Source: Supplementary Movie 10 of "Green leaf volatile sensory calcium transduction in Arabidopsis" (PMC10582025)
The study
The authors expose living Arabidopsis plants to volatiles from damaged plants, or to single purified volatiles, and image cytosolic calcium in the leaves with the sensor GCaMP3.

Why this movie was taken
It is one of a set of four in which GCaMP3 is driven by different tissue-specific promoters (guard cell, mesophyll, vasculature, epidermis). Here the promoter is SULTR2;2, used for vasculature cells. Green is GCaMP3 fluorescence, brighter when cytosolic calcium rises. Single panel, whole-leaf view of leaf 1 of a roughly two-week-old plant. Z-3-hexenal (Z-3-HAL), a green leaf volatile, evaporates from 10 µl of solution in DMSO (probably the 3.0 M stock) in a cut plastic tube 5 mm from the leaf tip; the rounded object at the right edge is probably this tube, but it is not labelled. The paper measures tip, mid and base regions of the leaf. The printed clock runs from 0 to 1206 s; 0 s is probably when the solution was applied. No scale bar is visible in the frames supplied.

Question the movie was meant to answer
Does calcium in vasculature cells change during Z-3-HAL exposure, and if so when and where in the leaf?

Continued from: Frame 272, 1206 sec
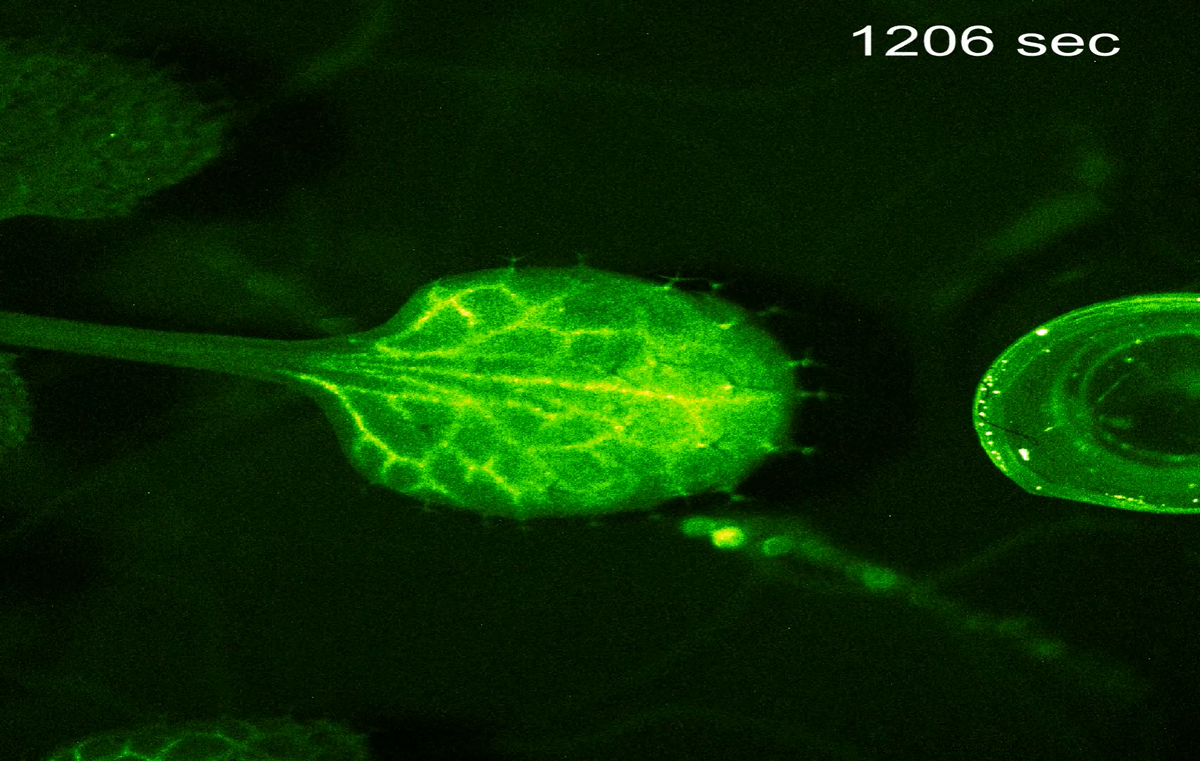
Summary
Arabidopsis leaf vasculature cells respond to Z-3-hexenal vapour by raising cytosolic calcium, which brightens GCaMP3. The cells are probably bundle sheath and cells within the veins, where the SULTR2;2 promoter is active (PMC6137973). The response has two phases. A first pulse half-rises in the finest tip veins by about 57 s, in mid-leaf loops by 93-106 s and in basal marginal loops by about 115 s. It dips by about 15-30% in most side veins near 180-240 s. Calcium then climbs slowly past the first peak until about 600 s and stays high to 1206 s, sagging about 10% in the basal loops. The proximal midrib starts only near 225 s and the vein at the petiole junction later still. Continued vapour supply or impaired calcium removal could sustain the second phase. The tip-to-base order and late midrib fit vapour entering across the blade, probably through stomata, better than conduction down the midrib; relay from mesophyll or along marginal veins remains possible. From about 250 s a separate diffuse glow builds between distal veins and spreads toward the base over minutes. The petiole shows no clear rise.

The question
Yes, vascular calcium rises during Z-3-HAL exposure, first near the tip and last in the proximal midrib and petiole-junction vein. The movie answers clearly for whether and where, and well for when: 0-40 s shows rest, 45-150 s the first wave, 180-240 s the dip, 250-600 s the second rise, and 600-1206 s persistence. Three limits remain. Onset relative to vapour arrival is uncertain because 0 s is only probably application. The late interveinal glow contaminates tip intensity after about 250-300 s, so late whole-region values are not purely vascular, and display brightness is not calibrated calcium. This is one leaf without a solvent control. In the companion mesophyll and guard-cell movies, whole-region signals rise no earlier than these veins, and in a companion Z-3-HAL leaf where veins and surrounding tissue both report, mid-leaf veins brighten ahead of the tissue around them. That gives no support for mesophyll driving the veins, but the leaves and display gains differ, so it cannot prove a direct response.

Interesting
First, distal interveinal tissue brightens slowly while basal areoles gain less and later. A similar late glow along the distal midrib, with glowing trichomes, appears in the companion guard-cell movie. That points away from sensor in mesophyll and toward autofluorescence or altered tissue optics. It is not evident in the mesophyll movie, where the tube looks far dimmer and a weak glow could be missed. Z-3-hexenal probably forms Schiff bases with amino groups (PMC12193613), but whether that makes leaf tissue fluoresce is a guess. Sensor-free leaves and spectral imaging would settle it.

Second, branched trichomes at the distal margin, not evident at 0 s, are faint by about 300-400 s and clear by 604-1206 s. They could be taking up vapour and becoming autofluorescent, or expressing the sensor weakly. The change is clear, its meaning uncertain; sensor-free and trichomeless (*gl1*) leaves would test its source and whether trichomes aid sensing.

Third, one neighbouring leaf's veins brighten from about 150 s, and another leaf brightens at the end nearest leaf 1, while leaf 1's petiole stays dim. Drifting vapour is likely, though the petiole may simply report poorly. Enclosing leaf 1 separately, or detaching the neighbours, would test vapour against vascular relay.

